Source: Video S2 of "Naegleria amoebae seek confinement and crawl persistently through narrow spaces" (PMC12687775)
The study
The authors film the non-pathogenic amoeba Naegleria gruberi (strain NEG-M), a model for the brain-infecting N. fowleri, in surroundings of different geometry: on glass, between coverslips, in microchannels and in three-dimensional granular gels. They ask how the surroundings affect its crawling and its protrusions.

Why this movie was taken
It is the high-magnification view of cells mixed into 0.45% Carbopol, a transparent matrix of densely packed, swollen hydrogel particles about 5 µm across, used to mimic pond sediment. Imaging is DIC; there is no fluorescent label. Two example cells are shown, apparently one after the other, so the printed clock (min:s) may restart. The interval between frames is not stated. Scale bar 20 µm. In DIC the authors tell apart lamellar protrusions (wrinkled edge, actin-filled) and blebs (rounded edge, initially without actin polymer). Any letter printed beside a protrusion is their abbreviation: B for bleb, L for lamellar.

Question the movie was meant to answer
What kind or kinds of protrusion do the amoebae make inside this matrix, and how do these change over time?

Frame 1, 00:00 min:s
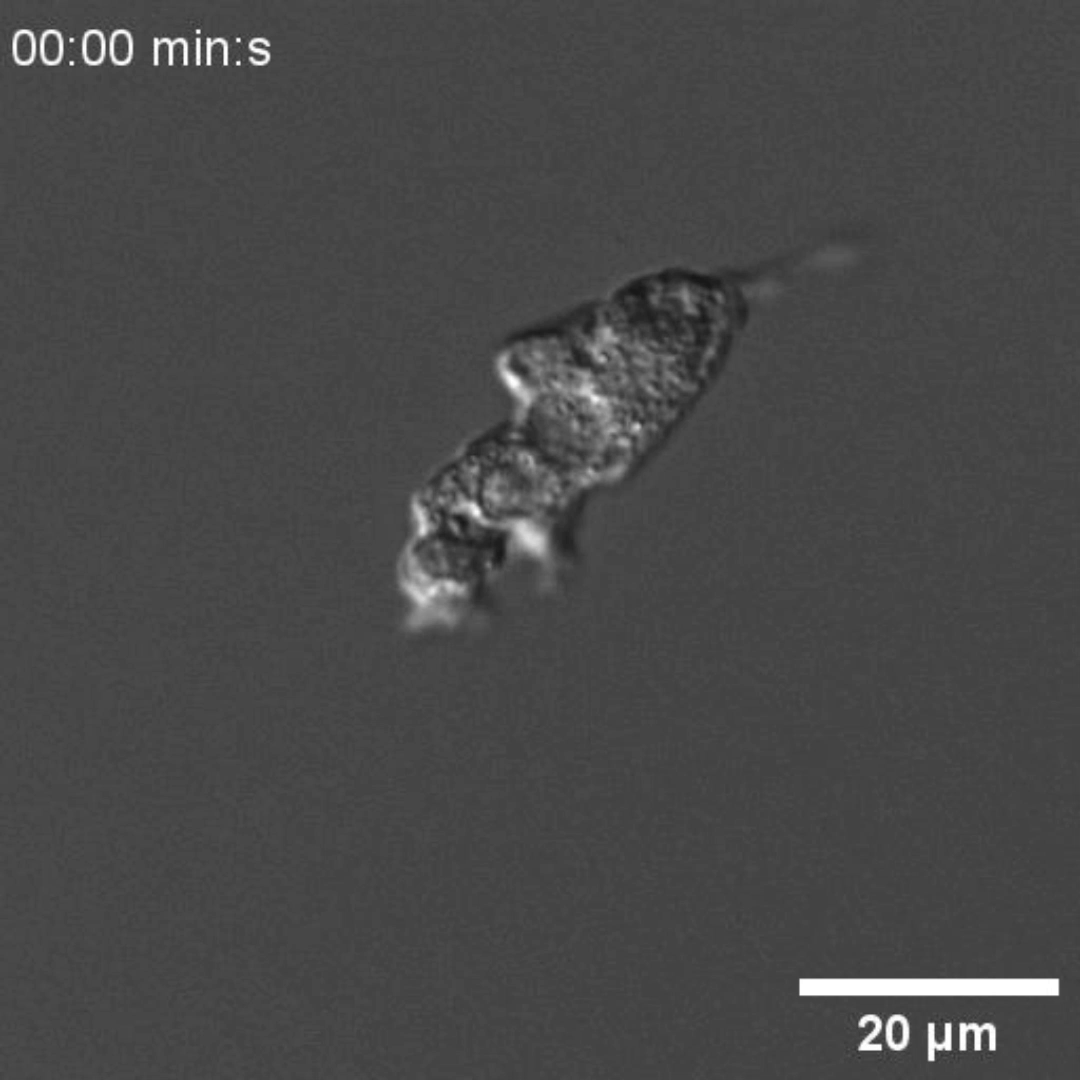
A single *Naegleria gruberi* amoeba is threading through packed, swollen hydrogel particles, which are transparent here, so only its own shape reveals the obstacles. Naegleria amoebae crawl without cytoplasmic microtubules and rely on actin. In lamellar protrusions, branched actin polymerising under the membrane pushes the edge forward. In blebs, myosin-driven cortical contraction pressurises the cytoplasm, and membrane that comes free of the cortex balloons out before actin rebuilds beneath it. Flat glass favours lamellar crawling in many amoeboid cells, while confinement often favours blebs; the movie asks which this cell uses when gel surrounds it on all sides.

The cell is already elongated and probably polarised, about 35 µm long. Its broad, granule-packed body tapers to a thin trailing filament, probably a uroid-like tail still attached to the matrix. The opposite end narrows into lobes separated by notches, as expected of a soft cell moulding itself around particles of about 5 µm. Its tip and a side projection have irregular, wrinkled margins and drift out of focus, suggesting lamellar protrusions reaching into gaps above or below this plane. No smooth, clear, rounded bleb is evident. Direction of travel and protrusion type remain inferences until the edges move.

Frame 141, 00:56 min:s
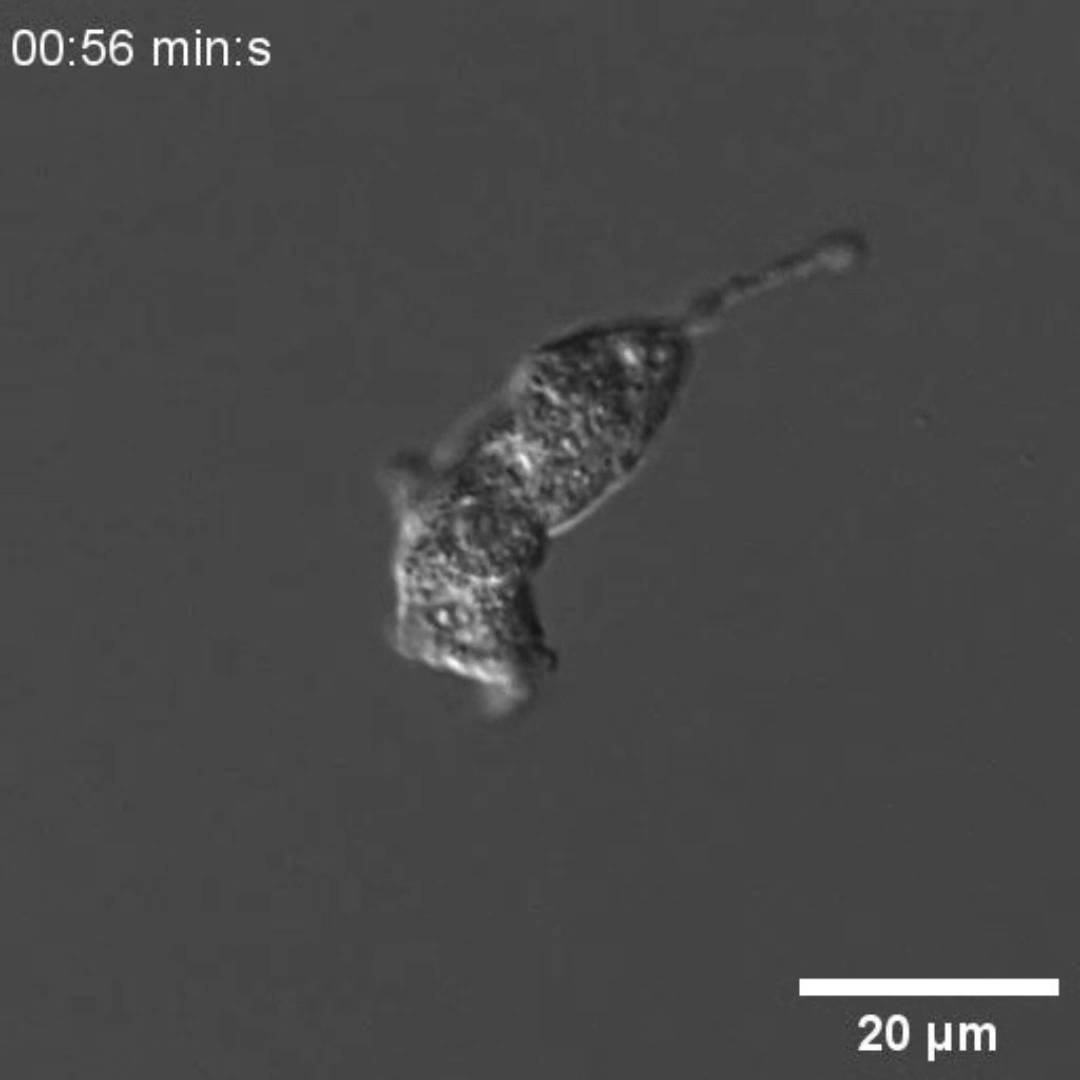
The amoeba is crawling away from its tail, which confirms the polarity guessed earlier. The tail's knobbed tip stays put while the rear of the body advances about 5 µm, so the filament lengthens to about 14 µm. That fits a uroid-like tether still stuck in the gel. This pace, about 5 µm/min, is slow for *Naegleria*, which crawls much faster on glass.

After the refocus near 00:19, the leading lobe keeps an angular, wrinkled margin as it spreads and fills with granules, and the rear grows slimmer. Actin polymerisation probably pushes this lamellar-type front, with rear contraction driving cytoplasm through the narrow neck between particles. No smooth, clear bleb is evident at these times.

The cell also revises its route: the side projection at the neck shrinks back by 00:46, and by 00:56 a new, blurred one reaches from the opposite flank. The cell is probably testing gaps and withdrawing from unproductive ones, though focus hides the newcomer's type.

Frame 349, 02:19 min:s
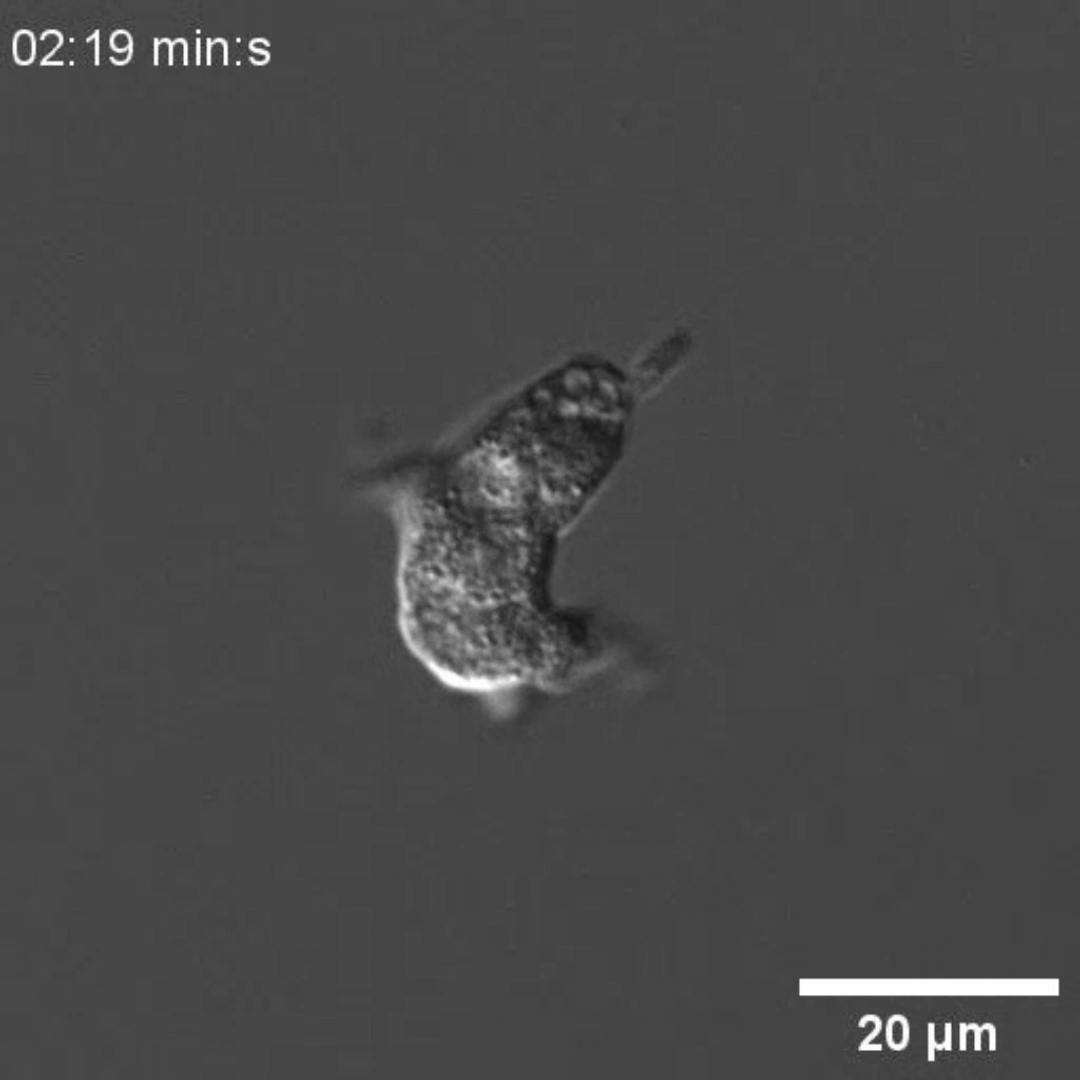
The amoeba frees its rear and redirects its front. The tail, anchored until 00:56, lets go by 01:09 and reels in about 12 µm by 01:37, while the rear of the body advances only about 6 µm over the whole interval. Such recoil fits a stretched tether whose adhesion failed, probably helped by actomyosin contraction.

The rear then pushes out again. A smooth, rounded bump swells beside the tail stub from about 01:57, and between 02:07 and 02:19 a blunt rod extends about 3 µm backward to reach about 5 µm. The tail end is therefore probably a site of new protrusion as well as retraction; the rounded outline makes blebbing possible, although some refocusing could add to the apparent growth. Nearby round vesicles may be vacuoles feeding the contractile vacuole.

The old leading edge stops advancing and becomes smooth and convex. Granules reach its rim and it does not balloon outward, so I read it as a stalled, tensed front, perhaps pressed against gel, rather than a bleb. From 01:37 protrusion moves to the front's inner corner, where a frayed extension grows as the cell bends. The flank projection seen at 00:56 also persists and lengthens. Both look more lamellar than bleb-like, and the cell probably keeps several routes open at once.

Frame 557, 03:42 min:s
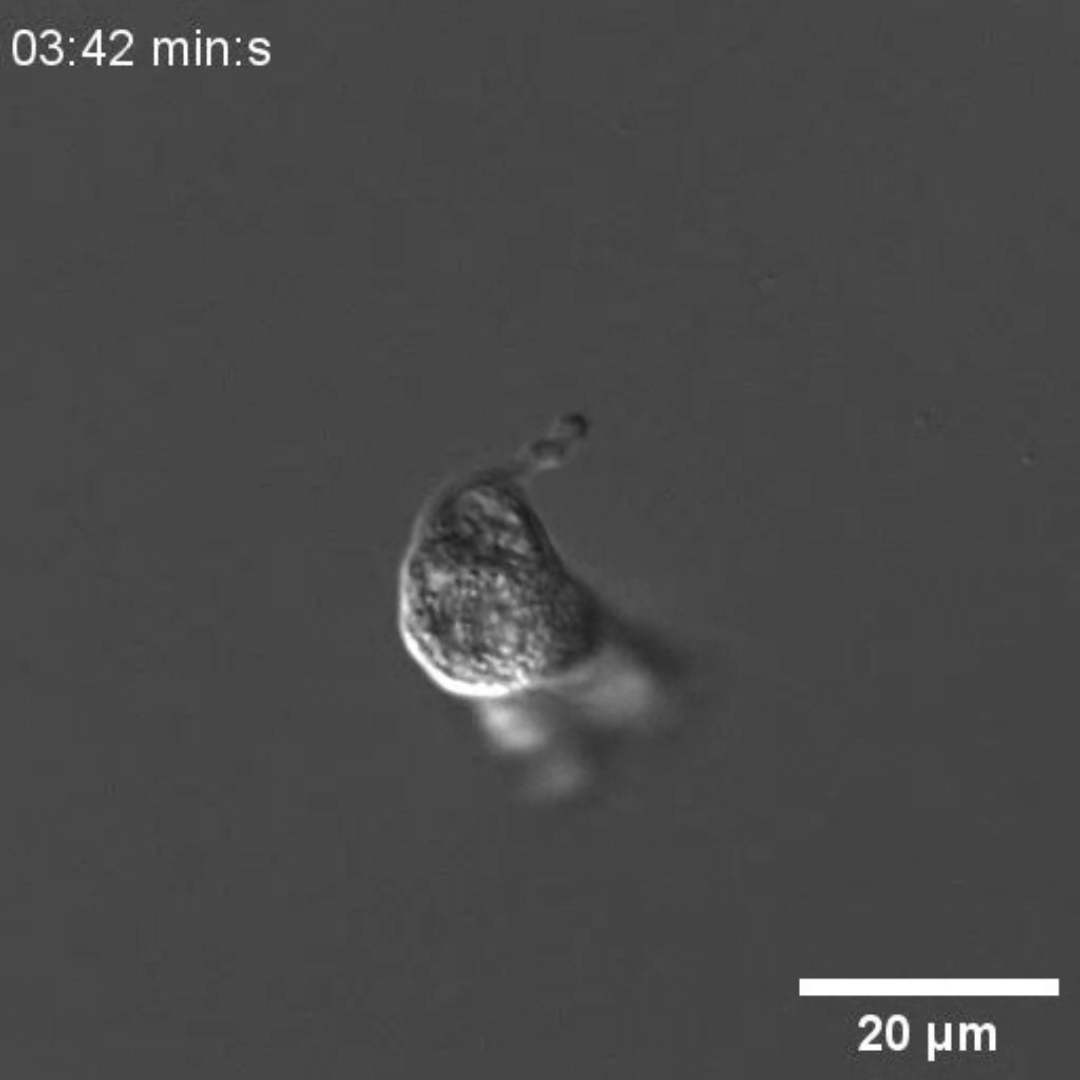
The amoeba is emptying its body through new protrusions at another depth, so it is migrating in three dimensions, while its tail blebs behind it. Its rear advances about 12 µm (nearly 9 µm/min), yet the smooth front rim stays put and the in-focus body shrinks. The inner-corner extension broadens, and from 03:14 the small projection beside the rim lengthens, with another blurred lobe beyond it by 03:42. Rear contraction probably squeezes cytoplasm into these gaps. Defocus rounds any outline, so these front lobes could be lamellae or blebs.

The tail is clearer. Its rod-like end holds still until about 02:46 while its neck stretches, as if anchored, then follows the body. At 03:02–03:05 the authors mark it B: within about a second a smooth knob roughly 2 µm wide pops out of its side, giving two round heads. One grows to about 3 µm as the other shrinks, and a further bud appears at the tip by 03:40. Such abrupt ballooning fits pressure lifting membrane off a contracting rear cortex, though myosin and pressure are not reported here. A rounded side swelling around 02:24–02:28 may have been an earlier one.

The flank projection shrinks away by about 03:01, consistent with the cell giving up one of its competing routes. The rear vesicles give way to one large vacuole by 02:33–02:46, which is lost by about 02:50, fitting contractile-vacuole filling and emptying, though expulsion itself is not seen.

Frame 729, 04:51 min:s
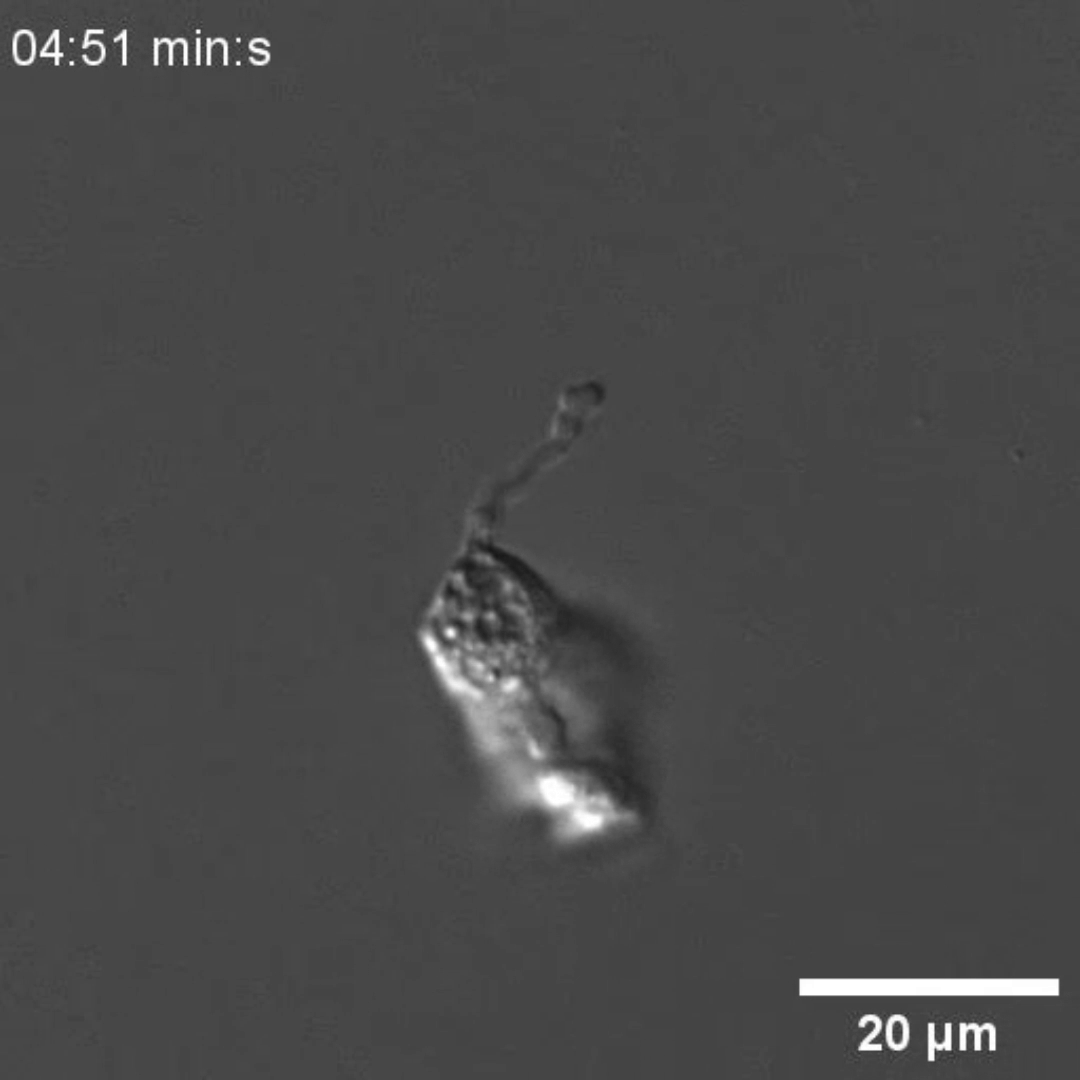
The amoeba commits to its new route, draining its body into the deeper front while its tail trails behind. The rear advances about 6 µm (roughly 5 µm/min) and the old body shrinks. Until about 03:55 the budding tail tip pushes roughly 2.5 µm away from the body, then stays nearly still, and the filament lengthens from about 9 to 14 µm. The uroid thus first grows at its end, continuing its blebbing, and is then drawn out as the body leaves it, probably because it has stuck to the gel again.

The blurred lobes become one broad connection to the body. Its leading end gains about 4 µm by 04:16, then stalls as cytoplasm keeps arriving. When it sharpens by 04:51, that end is angular and frayed, favouring a lamellar, actin-driven front over the bleb alternative; the flank lobe remains too blurred to classify.

A round body with a paler centre at 03:54–04:04 is probably the nucleus and nucleolus. A large rear vacuole fills by 04:16 and vanishes within about a second near 04:35. So sudden a loss fits contractile-vacuole expulsion better than slow drift out of focus, though a small refocus at that moment cannot be excluded.

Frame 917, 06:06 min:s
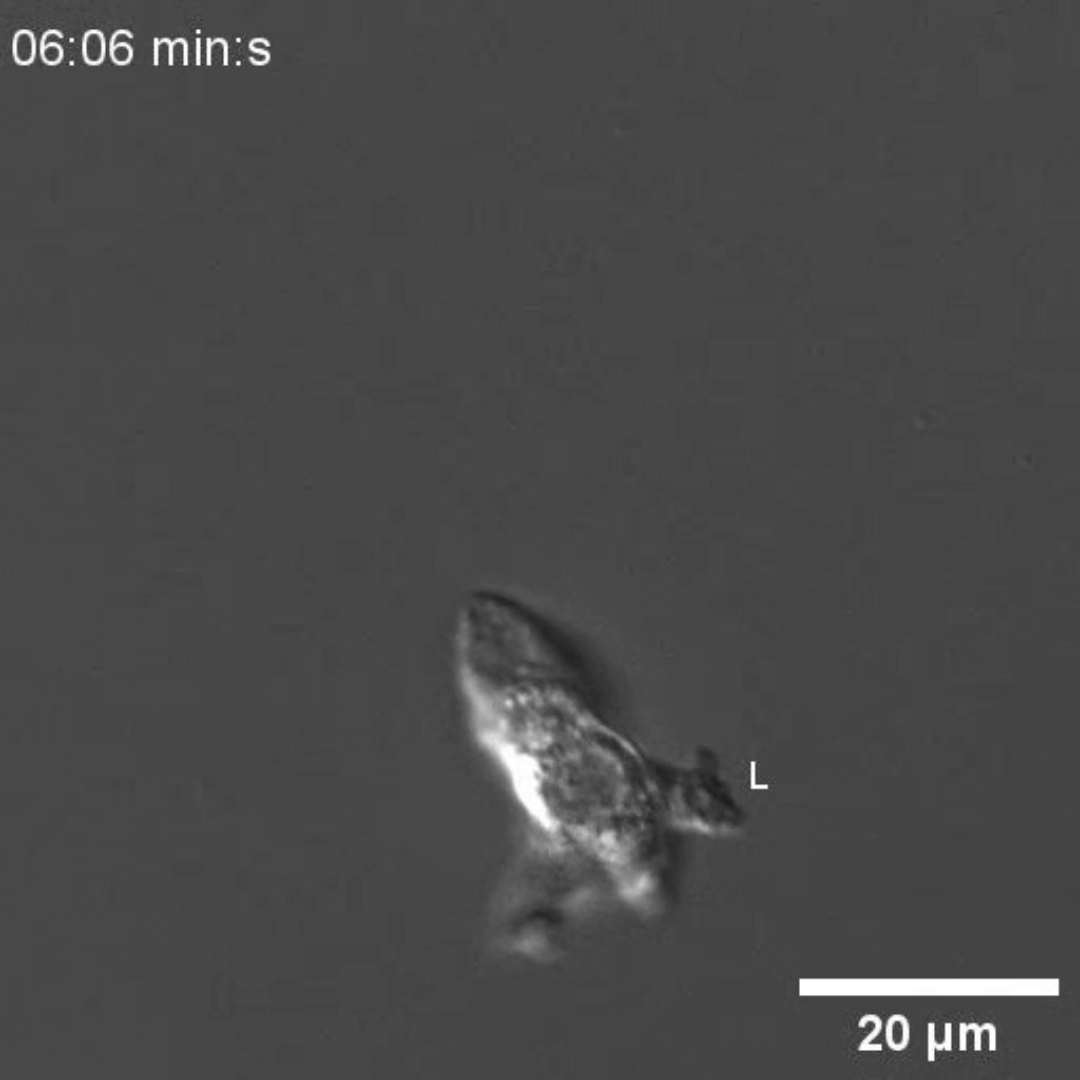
The amoeba retrieves its tether and splits its front into several competing protrusions. The tail tip holds until about 05:03, then shortens steadily and is absorbed by 06:06, while the rear of the body advances only about 4 µm. The uroid has therefore let go and been reeled in, probably by actomyosin contraction after its adhesion failed.

At the front, two narrow prongs fork apart by 05:03, probably into neighbouring gaps. The side prong stays rod-like, with a hooked tip, until 05:40, then widens gradually into the protrusion the authors mark L from 05:54. Its angular, notched edge at 06:06 fits actin polymerisation pushing a lamella through a constriction, rather than the abrupt ballooning seen earlier on the tail. The other prong shortens and thickens, while a blurred third lobe extends from the opposite flank from 05:40, its type unclear. The cell is again keeping several routes open.

A rear vacuole enlarges from about 05:02 and collapses within about a second at 05:23, some 48 s after the last one vanished. Its surroundings stay in focus, which supports a contractile vacuole emptying and refilling at the rear.

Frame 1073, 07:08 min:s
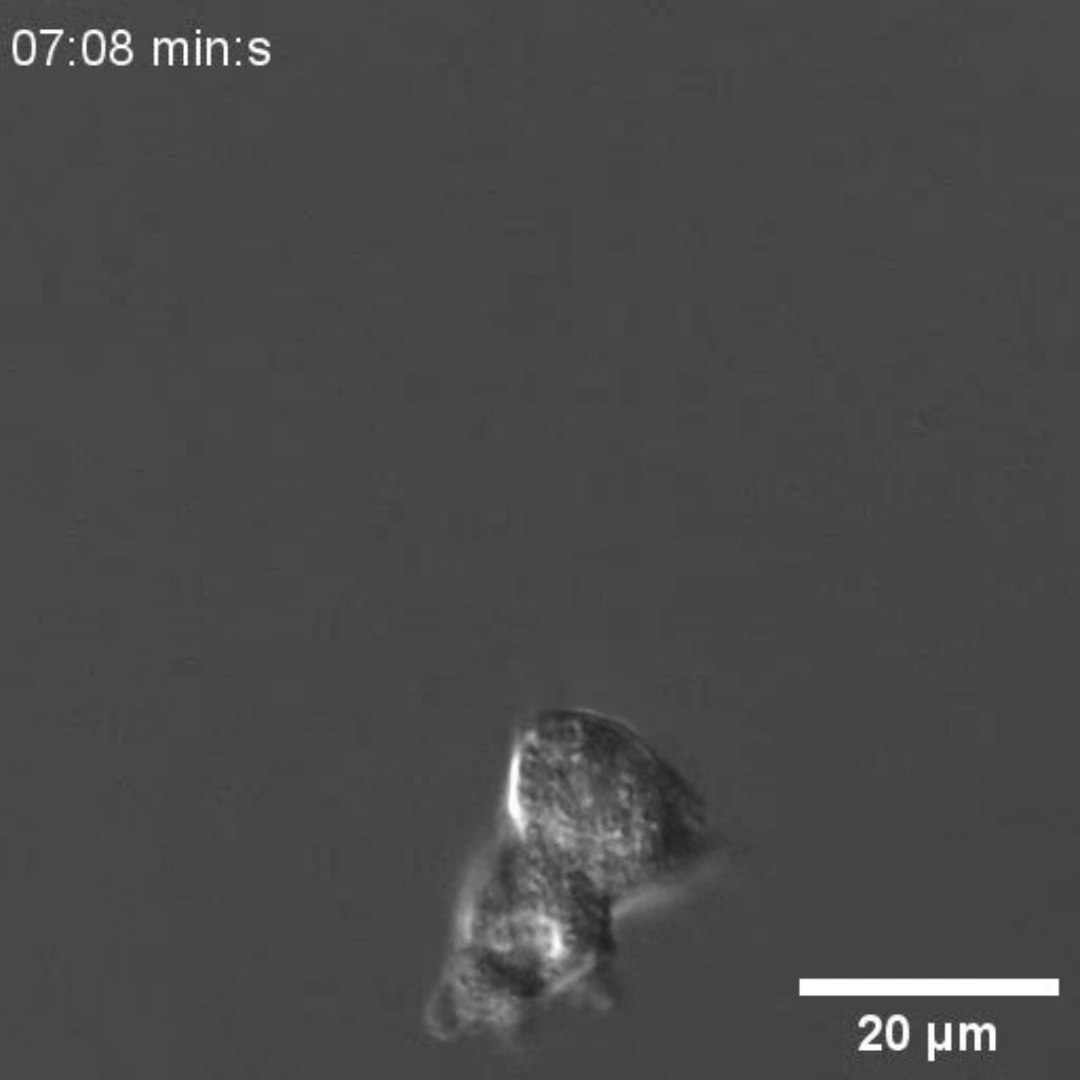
The amoeba settles the contest between its routes: it abandons the L lamella, pours its body into the third lobe on the opposite flank, and extends that lobe with a bleb. L loses its notched edge and thickens into a blunt stub by 06:37, then is drawn into the body by 07:08. The other prong is absorbed too. Actin assembly there has probably given way to disassembly and contraction.

The winning lobe first swells to about 9 µm across by 06:37, with little forward gain. At 06:53 a smooth, clear, granule-free blister rises from its tip, where the authors print B until 06:58. It spreads to several micrometres across within about 4 s and rounds up by 06:59, as expected when pressurised cytoplasm lifts membrane off the cortex. Granules then stream into it over the next few seconds, and from about 07:05 a second clear, rounded cap about 3 µm wide buds from its end. A ragged projection beside it persists, so both kinds of edge probably coexist on one lobe.

The rear advances about 11 µm in a minute, faster than in most earlier intervals, and leaves no tether in view. Losing that anchor may have helped. A ringed round body in the lobe from 06:58 could be the nucleus or a vacuole.

